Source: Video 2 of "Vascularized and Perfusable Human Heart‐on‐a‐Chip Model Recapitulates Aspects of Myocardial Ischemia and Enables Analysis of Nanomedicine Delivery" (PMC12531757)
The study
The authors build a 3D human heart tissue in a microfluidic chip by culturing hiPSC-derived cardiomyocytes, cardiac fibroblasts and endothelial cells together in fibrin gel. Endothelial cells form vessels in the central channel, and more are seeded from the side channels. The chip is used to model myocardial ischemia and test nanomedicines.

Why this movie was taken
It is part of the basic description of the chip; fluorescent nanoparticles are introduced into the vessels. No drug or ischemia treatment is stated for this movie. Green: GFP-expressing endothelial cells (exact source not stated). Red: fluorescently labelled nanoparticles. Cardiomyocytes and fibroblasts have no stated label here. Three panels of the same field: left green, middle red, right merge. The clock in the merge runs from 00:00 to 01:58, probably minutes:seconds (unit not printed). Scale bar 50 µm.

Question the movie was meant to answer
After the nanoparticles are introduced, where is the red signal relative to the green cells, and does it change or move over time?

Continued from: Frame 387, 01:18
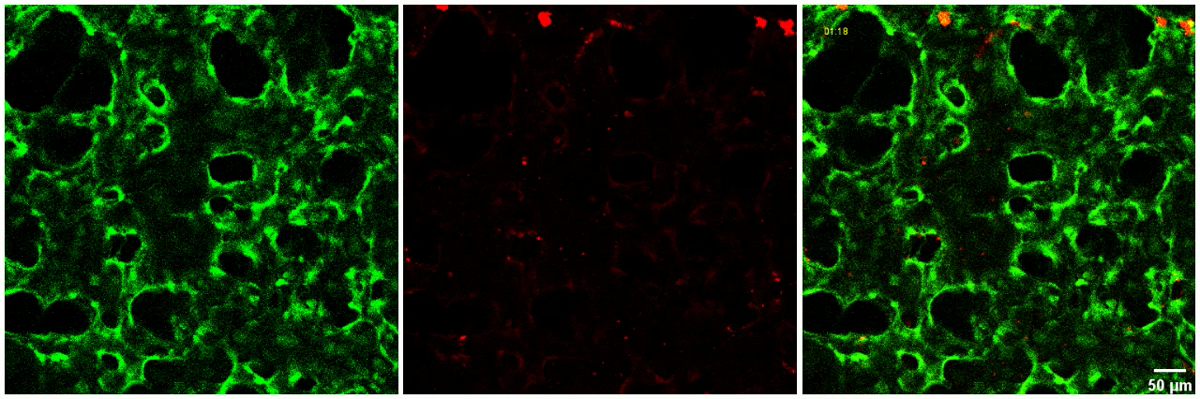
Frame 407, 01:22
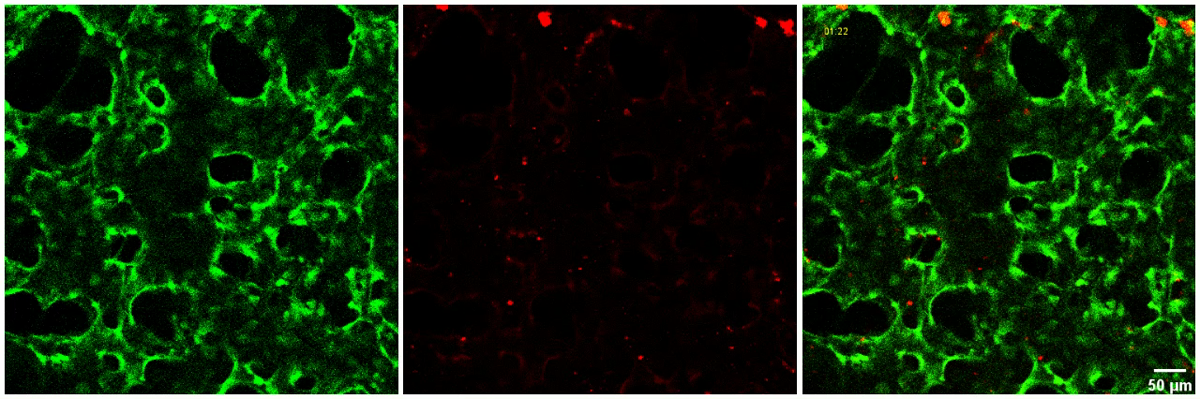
The vessels again replace their mobile nanoparticles while keeping the held ones. The two puncta in the lower central lane are gone by 01:20, when others appear higher in the lane and in the hazy endothelium left of the divided ring. These have left in turn by 01:22, when new puncta enter the lower lane and a compact aggregate appears between the two large lower spaces, at the mouth of a small dark pocket. Flow probably delivered it, but a single sighting cannot show whether it will lodge.

In the lower hazy endothelium a small punctum at 01:20 is replaced at 01:22 by a much brighter aggregate about 13 µm away. The difference in brightness makes a second arrival more likely than one particle slowed at the wall.

The walls stay at rest through these views, so the turnover does not need tissue motion. The thin partition across the divided ring looks clearer, perhaps through a slight depth shift. The ring's puncta stay on its wall throughout, as does one beneath the large lower left space, which fits attachment or uptake. The large black spaces show no leakage.

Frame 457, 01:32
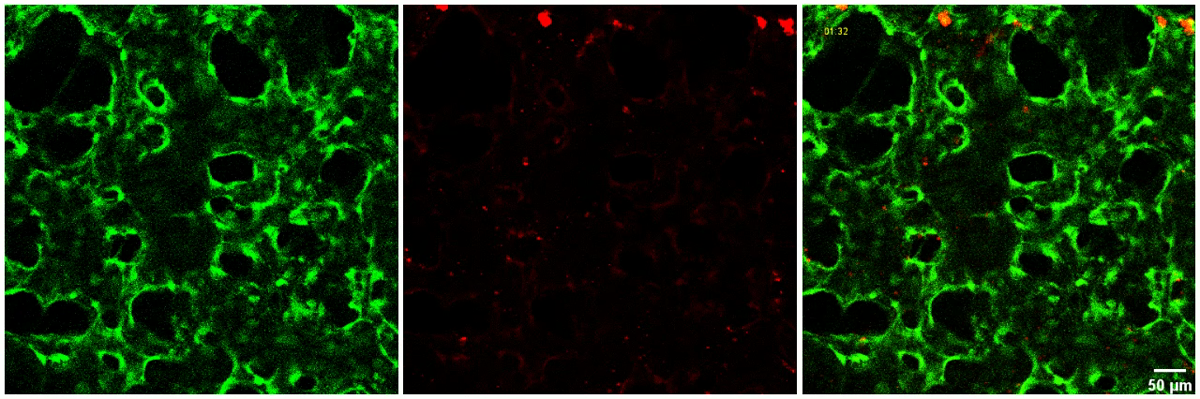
The vessels let go of both nanoparticle groups that had just arrived. The compact aggregate between the two large lower spaces and the bright one in the lower hazy endothelium are gone by 01:24, so neither lodged.

Mobile particles keep arriving in short-lived groups. Several lie in a row above the rectangular space at 01:24, one of them touching the patch held there, and they largely clear by 01:26 without joining it. Another row crosses the lower lane beside the divided ring at 01:28, with an aggregate near the lower left margin, and most of these are gone by 01:30. The rows could be particles carried along together, but no track gives a direction.

The endothelial walls stay at rest until 01:30, so flow again explains this turnover better than tissue motion. At 01:32 the lane begins to widen, by about 1 µm, roughly 18 seconds after the previous deformation started. Particles above the rectangular space, just left of the lane and beneath the large lower left space remain held without obvious growth, and the large black spaces show no leakage.

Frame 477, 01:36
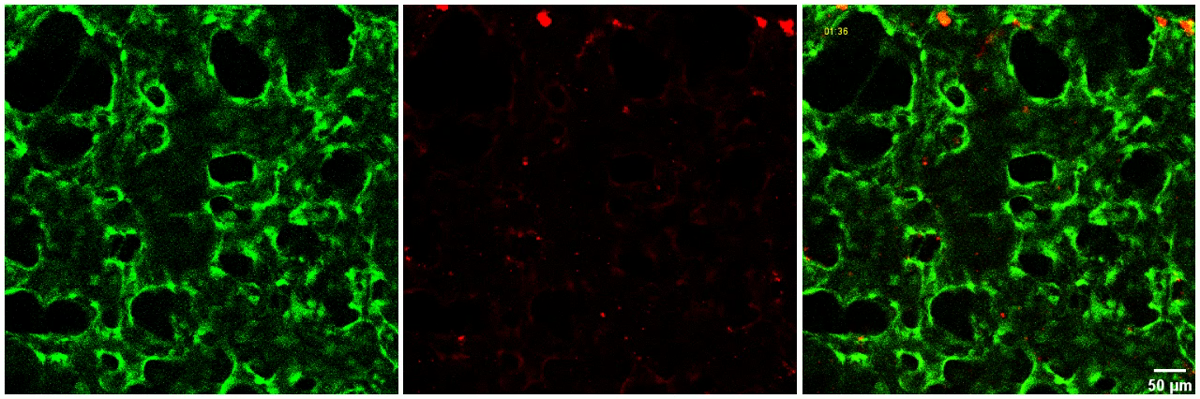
The tissue completes the widening that began at 01:32: the central lane reaches about 2 µm above its resting width at 01:34 and is halfway back by 01:36, with the lowest walls again lagging the upper ones. The interval since the last such event is about 19 seconds, slightly longer than the earlier ones. The regular return fits cardiomyocyte beating, although sampling about every two seconds leaves its true rate unknown. The small dark gaps beneath the rectangular space change shape along with it.

The vessels carry fresh nanoparticles past sites where others are already held, without adding to them. At 01:34 a small punctum lies roughly 20 µm from the held patch above the rectangular space, and another enters the lower lane beside the divided ring. Both are gone by 01:36, while the patch stays the same size. Most particles may pass at a different depth or not touch the wall. By 01:36 new puncta appear right of the small ring, below the rectangular space's right corner and in the lower hazy endothelium, but no track links them to earlier ones.

Particles in the crescent, on the divided ring and just left of the lane remain held, and the large black spaces show no leakage.

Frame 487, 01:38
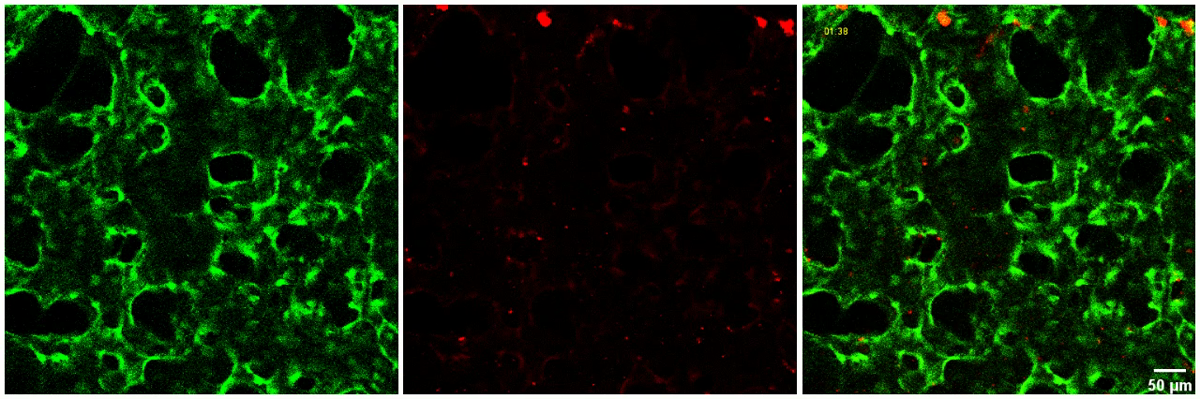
The tissue returns to rest as the vessels exchange mobile nanoparticles. The central lane is back to its resting width, the divided ring and the endothelium beneath the rectangular space resume their earlier shapes, and the lower walls have nearly caught up. This is the recovery from the widening that peaked at 01:34, so each deformation remains reversible. Elastic recoil of the gel and cells after cardiomyocyte pulling would do this, as would a fall in lumen pressure. The thin strand in the lane also fades and GFP structure along the lower edge of the large lower space changes, so part of the movement is probably in depth.

The punctum in the lower hazy endothelium is gone, while another appears between the two large lower spaces. Flow remains the likely carrier, though the depth shift weakens that inference here. A small punctum also appears roughly 30 µm below the held particle above the rectangular space; whether it will lodge is unknown. Particles just left of the lane and on the divided ring stay held, consistent with binding, uptake or trapping, and the large black spaces show no leakage.

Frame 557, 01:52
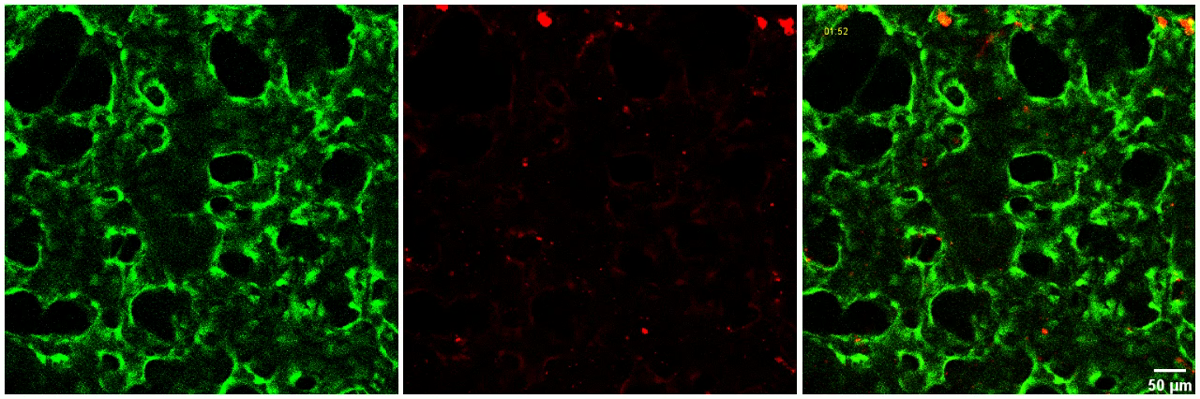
The vessels keep exchanging nanoparticles while their walls stay at rest, so flow is again a better explanation for the turnover than tissue motion. At 01:42 several puncta lie around the lane, including two aggregates in its lower half, and these are gone by 01:44. A punctum on the right wall of the large upper space at 01:46 is lost by 01:48. The one below the held particle above the rectangular space did not lodge. By 01:52 a compact aggregate about 9 µm across has arrived in the lower hazy endothelium, its fate unknown.

The rest lasts from 01:38 to 01:48. The lane then starts to widen at 01:50 and is about 1.5 µm above its resting width at 01:52, in the same pattern as before and on schedule for another round. The second gap beneath the rectangle blurs at the same time. A recurring pull by cardiomyocytes is the simplest reading, with a pressure pulse in the lumen still possible.

Particles above the rectangle, just left of the lane, on the divided ring and beneath the large lower left space remain held. The large black spaces show no leakage.

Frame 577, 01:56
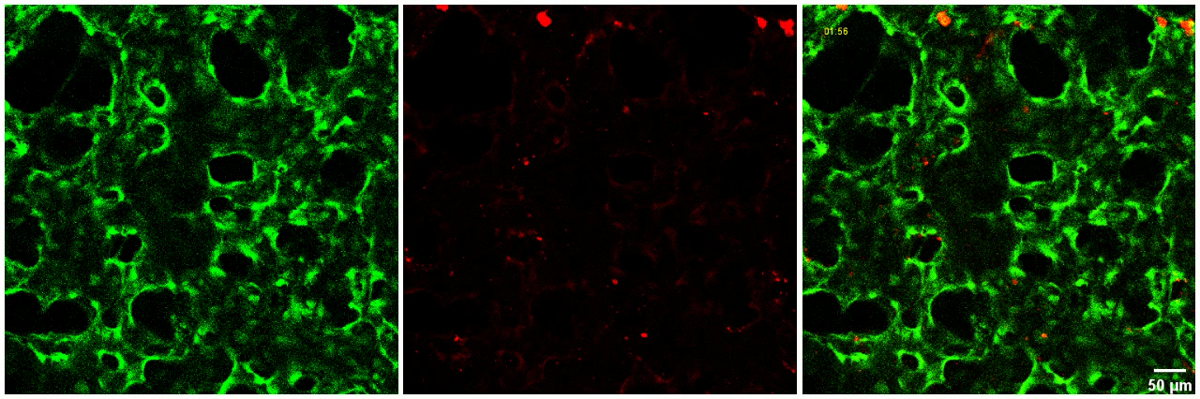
The vessels again let a mobile nanoparticle aggregate pass, although its disappearance and return could have been mistaken for capture. The compact aggregate seen in the lower hazy endothelium at 01:52 is gone by 01:54, when another lies roughly 70 µm to its right. By 01:56 that one is gone, and a similar aggregate sits almost exactly where the first was. Successive particles may follow a favoured path, or one may shuttle back and forth. In another heart chip, contracting lumens made beads oscillate in both directions (PMC10362508), but three positions cannot show that here. By 01:56 new puncta also lie below the oval space and in the haze right of the large upper space.

The central lane reaches about 1.8 µm above its resting width at 01:54 and is back to rest by 01:56, while the lowest walls are still returning. The second gap beneath the rectangular space becomes clearer again as part of this recovery. The event comes about 19 seconds after the last one.

Particles above the rectangle, just left of the lane, on the divided ring and beneath the large lower left space remain held, and the large black spaces show no leakage.

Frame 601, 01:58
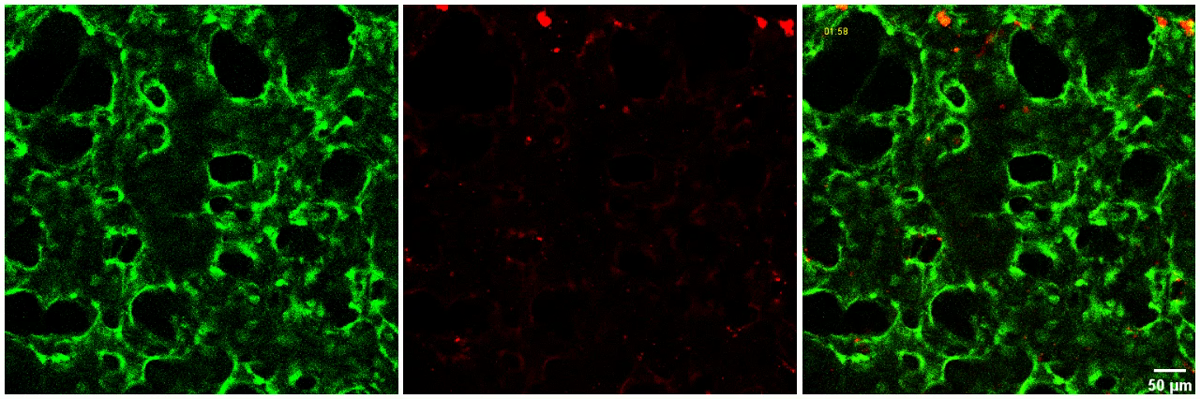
The vessels keep exchanging nanoparticles to the end, and a site that had retained them for nearly two minutes empties. The pair of particles just left of the lane, one bright and one faint, is gone at 01:58, and a similar bright and faint pair lies about 37 µm away, level with the crescent-shaped endothelium. The likeness suggests that the pair detached and moved together, although a replacement cannot be excluded. Long-held particles are therefore not all internalised; this pair was probably attached to the wall or trapped. The aggregate in the lower hazy endothelium and the punctum below the oval space also leave. Others appear beneath an edge clump and left of the particle above the rectangular space, again consistent with flow.

The lowest walls finish returning to rest, after the upper ones, and the divided ring's bright wall punctum stays in place. That particle, the one above the rectangle and the edge clumps still fit binding, uptake or trapping. The large black spaces remain nearly particle-free, so these two minutes show mainly transit with sparse retention and no visible bulk leakage.

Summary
GFP-expressing endothelial cells form a branched network in a fibrin gel shared with unlabelled cardiomyocytes and fibroblasts. Dim endothelial haze and a wide central lane are probably perfused lumen seen face-on. The nearly black spaces are more likely islands of gel and unlabelled cells. In the chip's companion beating movie, active cardiomyocytes likewise lie in the spaces between the vessels.

Nanoparticles are already present at 00:00, mostly as sparse puncta. From 00:04 to 01:58 mobile particles and aggregates come and go, often within two seconds, probably carried by flow. A smaller group, including the edge clumps and the divided ring's wall punctum, stays put, consistent with binding, uptake or trapping. Retention is dynamic: one punctum is captured at 00:34, the patch above the rectangular space gains a particle at 01:08, held ones leave at 00:30, 00:46 and 01:58, and one aggregate creeps along an endothelial margin from 00:22 to 00:42. No network-wide accumulation or visible leakage develops.

The network keeps its layout, but its walls move in a recurring cycle. The central lane is wide at 00:00, then widens by 1.5-2 µm for about four seconds around 00:23, 00:39, 00:56, 01:15, 01:34 and 01:53, returning to rest each time. Cardiomyocyte beating probably causes this, but the cause and true rate are not shown.

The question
Mostly answered. Nanoparticle signal lies over endothelial haze, within the central lane and on endothelial margins. The large black spaces hold almost none: about 0.3% of roughly 740 passing puncta fall inside their interiors, which make up 7% of the field. The signal changes and moves: aggregates appear and vanish at 00:20, 00:26, 01:02-01:06 and 01:52-01:56, while the edge clumps persist throughout. One aggregate can be followed for 20 seconds, covering about 64 µm along the wall toward the central lane, mostly at 2-3 µm/s. This supports transit with sparse retention. Two-second sampling in one plane leaves the path, direction and speed of the free particles unresolved, and some turnover may be particles crossing focus. The movie cannot separate surface binding from uptake, nor exclude slow or dilute leakage. Faint outlines on the walls may be GFP bleed-through.

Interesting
1. The endothelium surrounds many rounded islands, one with a partition. The network may be a sheet-like plexus pierced by tissue pillars rather than separate tubes. Confidence: moderate. Test: dextran-filled z-stacks with cardiomyocyte and fibroblast markers.

2. Retention is rare and reversible. The patch above the rectangular space is present from 00:00 and grows at 01:08, while the pair left of the lane holds until 01:56 and is gone at 01:58. Local adhesion, slow flow, narrow passages or sticking between particles could choose these sites. Confidence: high that some attachments end, low for cause. Test: fast volumetric tracking at controlled flow, washout, membrane and endosome markers, and uptake inhibitors.

3. The lane's walls move apart every 16-19 seconds as sampled, upper walls leading lower ones by about one view. In the companion beating movie, calcium rises and vessel movement occur together about every 6 seconds, so cardiomyocytes can move vessels in this system. A faster beat viewed every two seconds could appear this slow, and a pulsing pressure source could also widen the lumen. In another heart chip, contracting lumens drove beads back and forth (PMC10362508), so this cycle might help move particles. Confidence: high for the recurrence, moderate for beating, low for its effect on particles. Test: fast calcium, wall and particle imaging together, with pacing, then blebbistatin, with pump pressure recorded.

